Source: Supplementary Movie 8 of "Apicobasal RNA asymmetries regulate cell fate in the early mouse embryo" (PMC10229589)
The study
The authors film RNA in living mouse preimplantation embryos, ask where it lies inside cells, and test whether its position matters for what the cells become.

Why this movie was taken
It follows a wild-type (FVB/N), untreated embryo dividing from the 16- to the 32-cell stage, focusing on a division the authors class as symmetric (division plane perpendicular to the basal membrane). Magenta is total RNA, labelled with an injected fluorescent dye (probably F22); white is Membrane-GFP, marking cell outlines. It is a single 3D view, probably from confocal z-stacks. The movie is then played back with the dividing cell segmented and masked; in the last frame magenta appears only in the tracked cells, so its absence elsewhere is probably due to masking. Grey arrowheads labelled "Outer cell 1" and "Outer cell 2" mark the two sister cells. The printed clock is h:min, 00:00 in the first frame and 01:00 in the last; the exact frame interval is not stated. Scale bar 10 µm.

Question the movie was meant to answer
How is the RNA of the mother cell distributed between its two daughters in this division?

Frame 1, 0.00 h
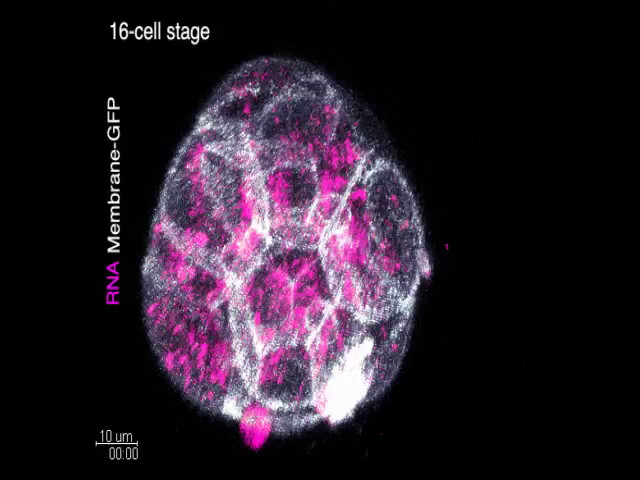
This is a compacted mouse embryo at the 16-cell stage, when position begins to separate two lineages. Outer cells have a contact-free apical surface and a basolateral side pressed against neighbours, and generally become trophectoderm; enclosed cells mostly form the inner cell mass. A division that separates apical from basal halves can give daughters different fates, whereas a plane perpendicular to the basal membrane should give both sisters some apical surface and some basal cytoplasm. The movie asks whether RNA is then shared evenly too.

The blastomeres are tightly packed, with Membrane-GFP tracing long shared contacts under a smooth outer contour. RNA is unevenly placed within cells: it forms clumps in the cytoplasm around darker, rounded areas that are probably nuclei. In one large outer cell, dense RNA lies along the side facing the embryo's interior, with sparser foci toward the free surface, fitting the basal enrichment reported for outer cells at this stage. Another outer cell has RNA scattered throughout and no clear nuclear void, so it may be entering mitosis, though overlapping depths in this view could hide a nucleus. No cleavage furrow is evident, and the mother cell is not yet marked. The intensely bright bodies at the margin are probably polar bodies or fragments.

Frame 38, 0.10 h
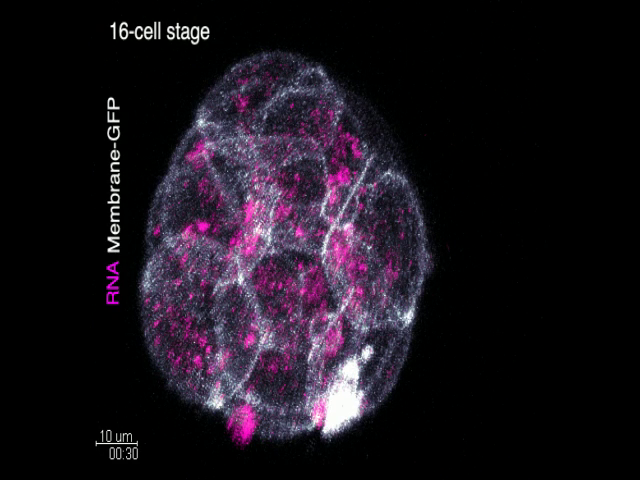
By 00:30 on the printed clock, the outer cell that lacked a clear nuclear void has rounded up. Its border with the outer neighbour above now bulges into that neighbour, and a shallow notch marks where the two meet at the surface. RNA remains as separate foci spread through its cytoplasm, still without an obvious nucleus. Together these features strengthen the earlier suspicion of mitosis: in dividing cells, cortical actomyosin tension and osmotic pressure drive rounding, and nuclear breakdown lets cytoplasm fill the former nuclear space. No furrow is clear, and without a chromosome marker the phase is unknown, so calling it the mother cell is still a guess.

The large outer cell on the opposite side keeps its RNA mostly toward the interior, so basal enrichment persists in a cell that is apparently not dividing. RNA and Membrane-GFP both look dimmer across the embryo, which suggests bleaching or a display change rather than RNA loss.

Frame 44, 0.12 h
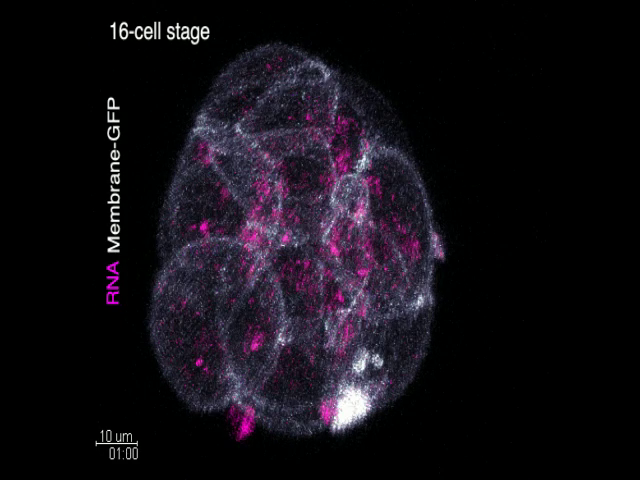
By 01:00 the outer cell that rounded up is still strongly rounded. It bulges further into the outer neighbour above, and the notch at its other edge has deepened, as expected if high cortical tension is reducing its contacts. Beside it, Membrane-GFP outlines a broad, lens-shaped profile holding one RNA cluster. This could be a daughter beside its sister, but a border here was already faintly visible at 00:30, so it may be an existing neighbour. Without a visible ingressing furrow, I cannot say that cytokinesis occurred. RNA foci in the rounded cell are few and dim, but across the whole embryo RNA signal has fallen to about a third and Membrane-GFP to about half of their 00:00 levels. The dimness is therefore no sign of RNA loss, and partitioning cannot be judged yet.

The outer cell on the opposite side stays elongated, with broad contacts and no mitotic rounding. Its RNA is more spread out, with foci toward its free surface as well as along its inner side, so its basal enrichment looks less sharp than at 00:30 although nothing shows it entering mitosis.

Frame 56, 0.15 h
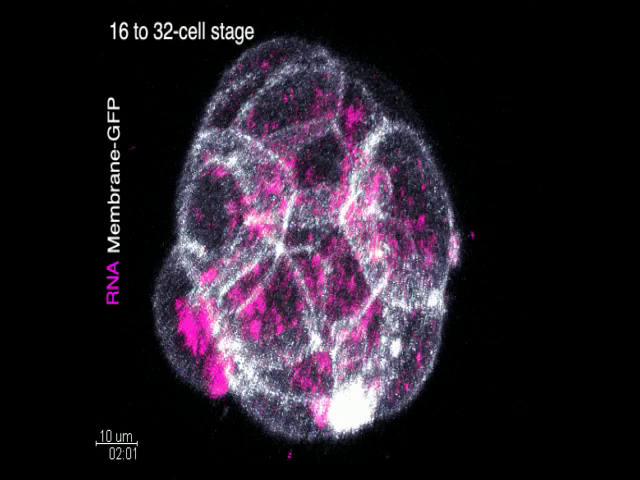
The embryo is moving through its fourth-to-fifth cleavage transition, and the rounded outer cell has probably divided between 01:00 and 01:30. Its broad profile gave way within that half-hour to a smaller outer cell protruding at the surface, beside narrow, wedge-shaped cells whose straight borders converge deep inside. These borders persist and sharpen by 02:01, as expected if cells relax after mitosis and re-adhere. Cytokinesis can fit between such samples, so no furrow was caught, and I cannot pair sisters or read the division plane.

The protruding cell now carries dense RNA along its interior-facing side and little beneath its free surface. If it is a new daughter, basal enrichment is already present soon after division, either inherited or quickly rebuilt. Both signals roughly doubled embryo-wide since 01:00, so intensity cannot be read as RNA synthesis.

The opposite outer cell has neither rounded nor divided, and its RNA is again denser toward the interior, as expected if basal enrichment is maintained through interphase.

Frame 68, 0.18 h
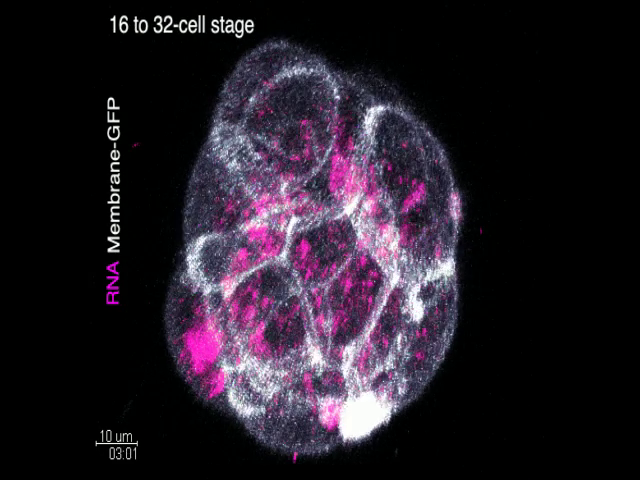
The embryo's divisions remain staggered: another cell, at the end opposite the large bright body, probably entered mitosis between 02:31 and 03:01. Until then it was broad, with a nearly straight inner border; it is now almost spherical, its RNA is in small scattered foci, and it has no obvious nuclear void. That resembles the earlier rounded cell and fits mitotic cortical tension, although a shift in viewing depth could exaggerate the change. No furrow shows, so its division plane and link to the marked sisters remain unknown.

Deeper in, contacts that nearly met at one point have separated around a broader, polygonal cell containing RNA, probably through re-adhesion and rearrangement. One narrow wedge's border is no longer visible, so my claim that those borders persisted was too strong. A neighbour shows RNA around a rounded void, consistent with an interphase nucleus.

The protruding outer cell keeps its dense RNA near the interior, now more compact. That favours stable localisation in this cell, but says nothing yet about equal inheritance.

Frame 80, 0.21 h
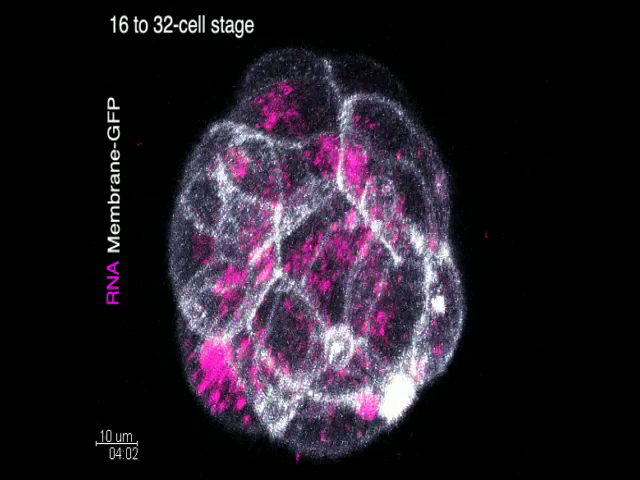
The embryo has probably completed another outer division at the end where a cell rounded up. By 03:31 two domes bulge there in place of the single sphere, and by 04:02 Membrane-GFP marks a border running inward from the notch between them, as expected once daughters flatten and re-adhere. If they are sisters, both kept a free surface, consistent with a symmetric division. However, a faint contour already lay beside the sphere at 03:01, and another rounded cell appears just beneath at 03:31, so the pairing is unproven.

The brighter dome goes from a few foci to a larger RNA cluster toward its interior side, which probably reflects basal relocation as interphase resumes, though a change in viewing depth may contribute. Little RNA is visible in its neighbour, so equal sharing cannot be judged.

The protruding outer cell's RNA has loosened into foci extending away from its dense mass, so "stable localisation" was too strong. Deeper in, a Membrane-GFP-rich ring several micrometres wide seems too large for a midbody; it may be a cell's tapered end or a fragment.

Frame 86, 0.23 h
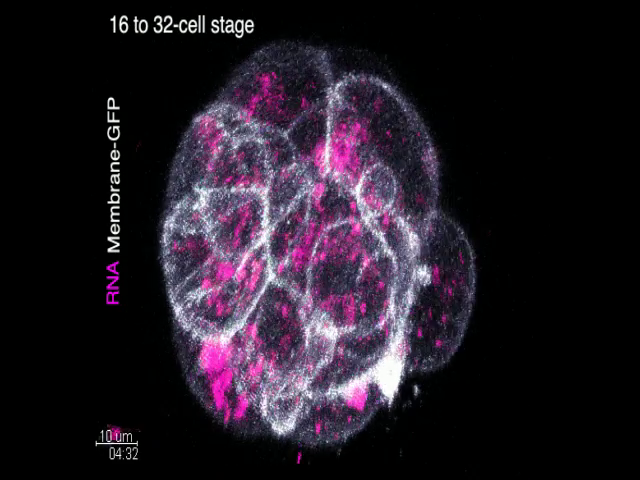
A flattened outer cell beside the intensely bright body has probably entered mitosis: between 04:02 and 04:32 it goes from a thin crescent over its neighbours to a broad dome bulging from the embryo. Its RNA is now in small scattered foci with no clear nuclear void, as in the earlier rounded cells. That need not mean that basal clusters dissolve in mitosis, because this crescent showed no dense cluster beforehand, and in the authors' film of asymmetric division a rounded outer cell keeps its basal RNA cluster until it divides. No furrow is visible, and a shift in viewing depth could exaggerate the swelling.

The two domes at the far end do the reverse. The notch between them has nearly smoothed away, as expected when tension falls after division and contacts spread again. RNA in the brighter one is looser, so my suggestion of basal relocation there is weaker.

Deeper in, slanting borders have given way to a large rounded profile with RNA around a dark centre, probably an interphase nucleus. The Membrane-GFP-rich ring is now an irregular patch at this cell's edge, fitting folded or tapered membrane.

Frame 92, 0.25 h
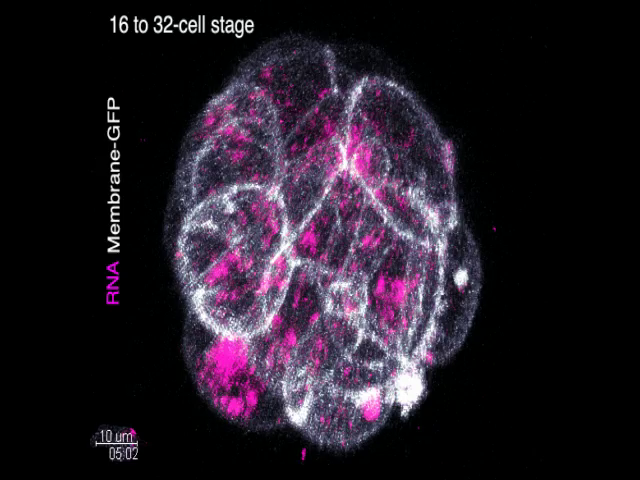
An outer cell on the flank above the RNA-richest cell is probably rounding or dividing. By 05:02 Membrane-GFP encloses it in a smooth oval about 26 by 36 µm, where smaller compartments stood before. RNA is dispersed inside, an indentation marks its outer edge and a straight border runs in from there. Cytokinesis could produce this, but so could two overlapping cells, and no chromosomes are labelled. The RNA-richest outer cell below it bulges, with a notch between them. Its RNA remains dense but has spread from the interior side around small dark gaps.

The outer cell that domed beside the intensely bright body has become a thinner crescent with almost no visible RNA. Division followed by flattening would explain this, but only one profile shows and no furrow was caught, so a shift in viewing depth is as likely. The compact Membrane-GFP spot over it resembles one already at its inner edge, so it is not good evidence for a midbody.

Deeper in, the large profile with a nucleus-like void has given way to narrow borders and a dense RNA cluster. Division, rearrangement or a depth shift could do this. Inheritance between sisters remains unreadable.

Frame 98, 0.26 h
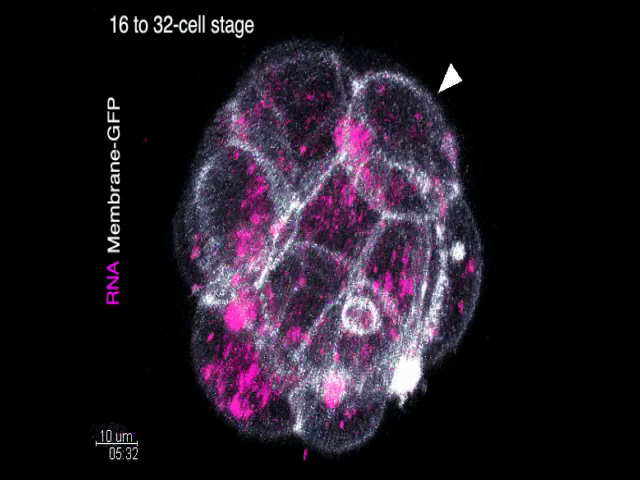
The marked outer cell, the mother the authors will follow, is still polarised before its division. Its outline leads back to the large outer cell that held RNA along its interior side at 00:00, so it has carried a basal bias, sharper at some times than others, for much of five and a half hours. It remains an elongated cell rather than a sphere, so full mitotic rounding is not yet evident. Between 05:02 and 05:32 the RNA at its inner end goes from a broad patch to a compact cluster, with only scattered foci toward its domed free surface. Part of that cluster may belong to the neighbour above: it straddles their border, and at 04:02 a cluster lay on each side of it. A curved Membrane-GFP border crosses the inner part of the cell, with a smaller RNA-containing profile beneath, which could be a deeper neighbour or more of the mother. No furrow is visible.

On the opposite flank, the large oval of 05:02 is gone. An outer cell there has RNA along its inner side and a dark area nearer its surface, possibly the nucleus, so whether it divided is unclear. The RNA-richest cell is spreading its RNA into streaks, without clear mitotic rounding.

The Membrane-GFP ring is crisp again, about 8 µm across and RNA-containing. This favours an enclosed cell fragment or a cell tip over my "folded membrane" reading.

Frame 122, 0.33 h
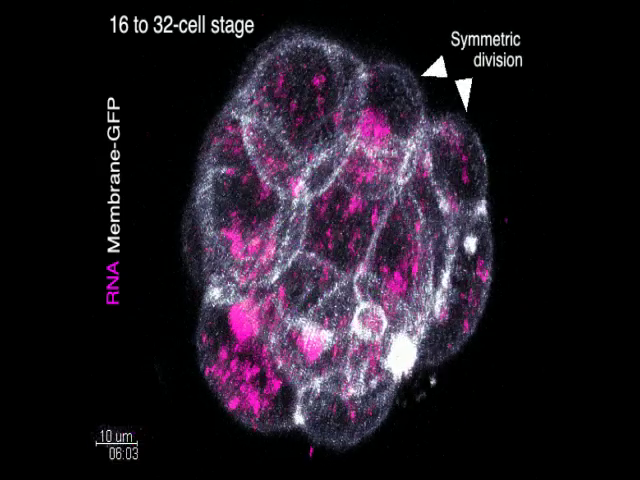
The marked outer cell has almost certainly divided between 05:32 and 06:03. A single broad dome has become two smaller ones separated by a deep notch, with Membrane-GFP-rich borders running inward from it. Both sisters keep a free surface, so the furrow probably cut from outside to inside, as the authors' "symmetric division" label implies. They remain strongly domed, as expected before cortical tension falls and contacts spread; furrow ingression itself fell between samples. The mother was still elongated half an hour earlier, so rounding and cytokinesis took less than about 30 minutes.

RNA looks unequal here, but this view cannot assign it. The brightest cluster sits at the inner end of the upper dome, across the border with the neighbour above, and may lie partly or mostly in that neighbour, which had its own cluster there earlier. Just beneath it, a rounded profile closed off by an arched Membrane-GFP border holds a second, more diffuse RNA patch that could be the inner part of the same sister. The other sister shows a thin streak and scattered foci in its dome. Only segmentation can say what each daughter received.

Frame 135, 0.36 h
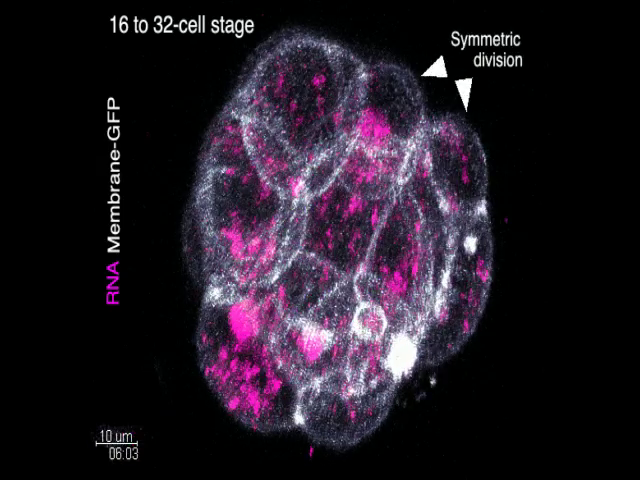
The embryo shows no further development here: the printed clock stays at 06:03 and the cells, contacts and RNA foci are unchanged, so the movie is holding on one time point. The unchanged RNA therefore says nothing about whether it is anchored in the new sisters, or whether the less-labelled one will later regain a basal cluster.

The held view does call for caution about the sisters' shared contact. Two Membrane-GFP borders, rather than one, run inward from the notch, with some RNA between them. A neighbour's tip may be wedged beneath the notch, or the sisters' membranes may be seen at different depths. The apparent inequality, a compact interior cluster in one sister and a thin streak in the other, thus still depends on which RNA belongs to which cell.

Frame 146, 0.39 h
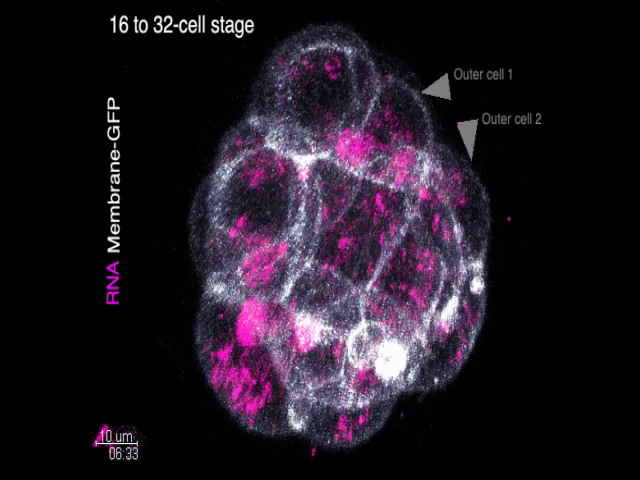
The two sisters are relaxing after division and spreading back against each other. Between 06:03 and 06:33 the deep notch between them becomes a shallow dip, and Outer cell 2 flattens from a small dome into the embryo's contour. Both keep a free surface, consistent with the "symmetric" label and with cortical tension falling as cells leave mitosis.

RNA is also rearranging. Outer cell 1 now shows foci through its once-dark outer cytoplasm, with dense clusters along its interior side, just above a sharper Membrane-GFP border that probably marks its base. Outer cell 2 has a haze and foci near the shared contact instead of a thin streak. The sisters therefore look less unequal than my 06:03 reading, though Outer cell 1 still seems richer. One cluster lies against the neighbour above and may not belong to it.

That neighbour now protrudes more and holds sparse RNA, perhaps because it is rounding. The cell below it has RNA on opposite sides of a large round void, probably an interphase nucleus.

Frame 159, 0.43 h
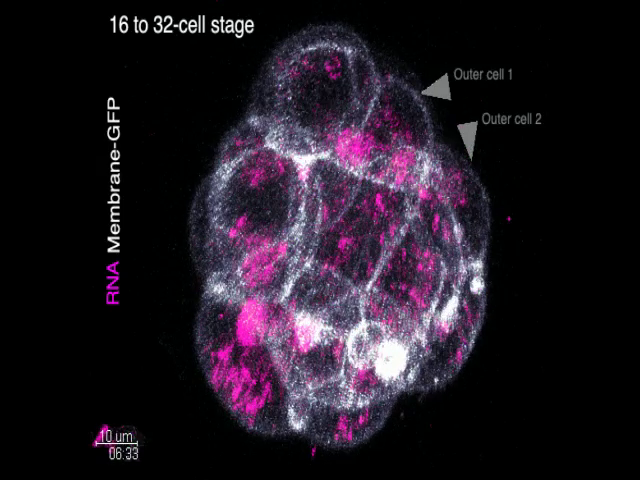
The embryo shows no further development: the clock stays at 06:33 and every contact and RNA focus is unchanged, so the movie is holding on this time point. It cannot show whether the sisters continue to flatten or whether RNA keeps redistributing within them.

The held view does weaken one part of my last note. Of the two dense clusters I placed along Outer cell 1's interior side, the one nearer Outer cell 2 appears partly enclosed by a faint, arched Membrane-GFP contour above the straight basal border. It could therefore lie in a tapered part of either sister or in a neighbour's tip wedged beneath them, while the other cluster straddles the border with the neighbour above. Only the scattered foci in Outer cell 1's outer cytoplasm, and the haze and foci in Outer cell 2, are reasonably assignable, so calling Outer cell 1 richer was premature.

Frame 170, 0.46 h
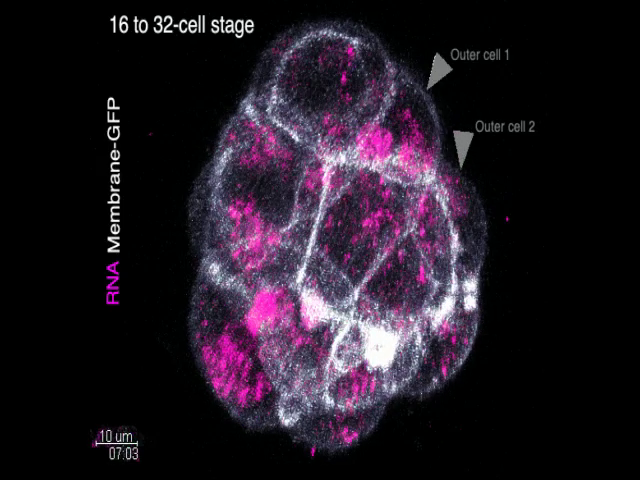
The sisters are settling into the outer layer as they leave mitosis. By 07:03 Outer cell 1 has lost much of its dome and the dip between the sisters is shallower, so both keep a free surface while their contacts spread.

Outer cell 1's RNA now lies mostly toward its interior side, with a dark zone beneath the free surface. The arched contour that made me doubt the cluster nearer Outer cell 2 is no longer evident, and that cluster sits directly above the basal border, so it more likely belongs to Outer cell 1. This suggests basal enrichment is returning within an hour or so of division. Outer cell 2 shows only a faint patch near the shared contact, but the other dense cluster still straddles the border with the neighbour above, so unequal sharing remains unproven.

That neighbour has a rounder Membrane-GFP outline, roughly 24 µm across, and sparse RNA. Mitotic rounding could do this, but its outline leads back to the brighter dome that emerged at 03:31. If that dome was a new daughter, a second mitosis only three and a half hours later would be unlikely, so either that pairing was wrong or a large nucleus and a change in depth explain its look. Deeper in, blurred borders resolve into one straight contact, through tightening or a depth shift.

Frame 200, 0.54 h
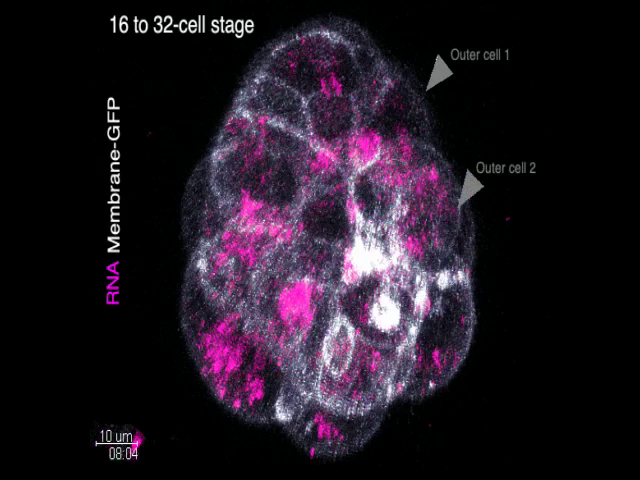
Outer cell 1 keeps integrating into the outer layer: by 08:04 the dip beside it has almost gone, as expected if tension has fallen and its contacts have spread. RNA lies near its base, with little beneath its free surface. The two dense clusters there merged into one band at 07:33, so the compact one now visible could be its own or the one that straddled the neighbour's border.

A broad profile full of RNA foci has appeared just inside Outer cell 2's arrowhead, where a thin rim had shown a faint patch. This may be more of Outer cell 2 coming into view. However, a dimmer rim still runs outside part of it, so it may instead be another cell, and Outer cell 2's RNA cannot be read here.

New Membrane-GFP borders appear beneath the rounded neighbour above by 07:33, and by 08:04 an RNA-containing cap lies over smaller compartments. This could be a division, but deeper cells coming into view are at least as likely, because the cap may itself be a daughter only about four and a half hours old.

Deeper in, two large cells sharing a slanting border give way abruptly to dense Membrane-GFP and small dark spaces, from rearrangement or changed depth. Some could be early fluid pockets, but that is a guess.

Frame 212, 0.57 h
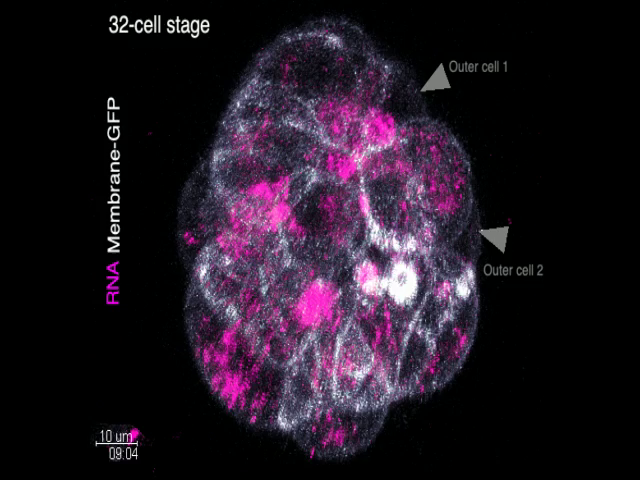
The embryo has reached what the authors now label the 32-cell stage, and a large RNA-containing cell has domed out at the surface between the two labelled sisters. It spans roughly 24 by 32 µm, and a sharp, curved Membrane-GFP border closes its inner side beside a dark area, possibly a nucleus. Its RNA foci lie largely toward the free surface. Outer cell 2's arrowhead has shifted past it to a thin, dim outer profile with almost no visible RNA, so the dome is probably a different cell that moved outward or came into view. It seems large for a new 32-cell-stage daughter, which would fit a cell that has yet to divide, although a Membrane-GFP streak through it could also mean two overlapping cells.

Outer cell 1 is a dim, RNA-poor profile with a dense cluster at its base. This fits lasting basal enrichment, but the cluster may belong to the neighbour, as before. The surface dip beside Outer cell 1 reopened by 08:34 and deepened by 09:04 as the large cell domed, so neighbours, rather than renewed tension in the sisters, may have reshaped it.

The small compartments beneath the upper cap vanished by 08:34, which makes a division there less likely still. Most dark spaces among the dense deep membrane have also gone, so lasting fluid pockets look unlikely.

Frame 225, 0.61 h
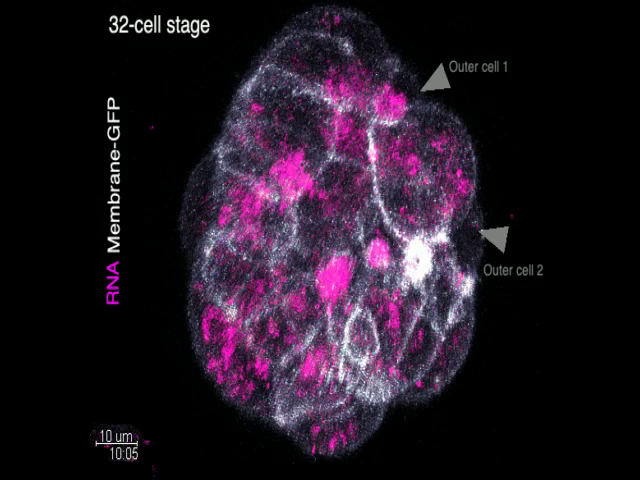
The large cell between the labelled sisters is rounding within the outer layer, while its RNA stays dispersed. Between 09:04 and 10:05 its inner Membrane-GFP border sharpens into a continuous curve, and a short border closes off its lower side, making a nearly oval profile. The dark area I suggested was its nucleus persists at 09:35 but is then crossed by RNA foci. If this is a 16-cell-stage blastomere that has not yet divided, mitotic rounding with nuclear breakdown would fit; squeezing by neighbours or another depth could also explain it, and no chromosomes are labelled.

Outer cell 2's arrowhead still rests on the dim, RNA-poor profile just below this cell. In this view that sister shows little RNA, but only a sliver of it is visible, so this cannot be read as its share.

The compact RNA cluster at Outer cell 1's base is now pressed against the contact with the large cell, close to the surface notch, while other RNA nearby is more diffuse. If the cluster is Outer cell 1's, it is better called contact-facing than simply basal. The sisters can no longer be compared here without segmentation.

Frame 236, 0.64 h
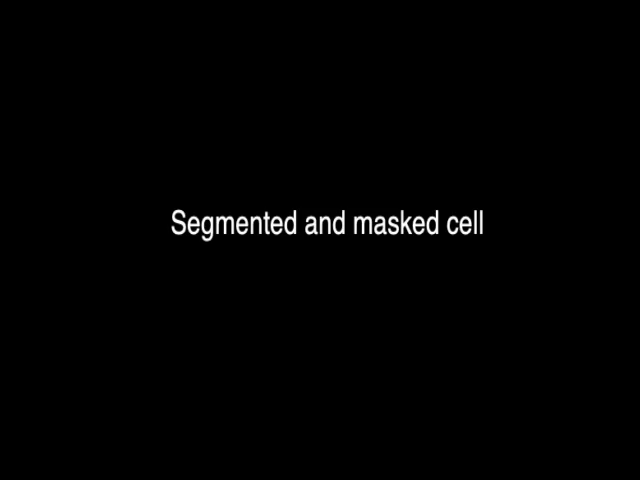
The embryo is not shown in this interval: a title card announces the playback of the segmented and masked cell, so nothing new can be said about the sisters or their RNA after 10:05.

The masked playback should address the main uncertainty so far, which is whether the dense clusters at the junctions belong to Outer cell 1, Outer cell 2 or a neighbour. If the mother's basal RNA was spread along her base, a plane perpendicular to that base should give part of it to each daughter. If the RNA was concentrated toward one end, as it seemed at 05:32, one daughter could inherit more even though both stay outside. Comparing the sisters at the same time point would also largely cancel the embryo-wide brightness changes. The result will still depend on how well Membrane-GFP defined each cell's limits, especially where borders were faint or doubled.

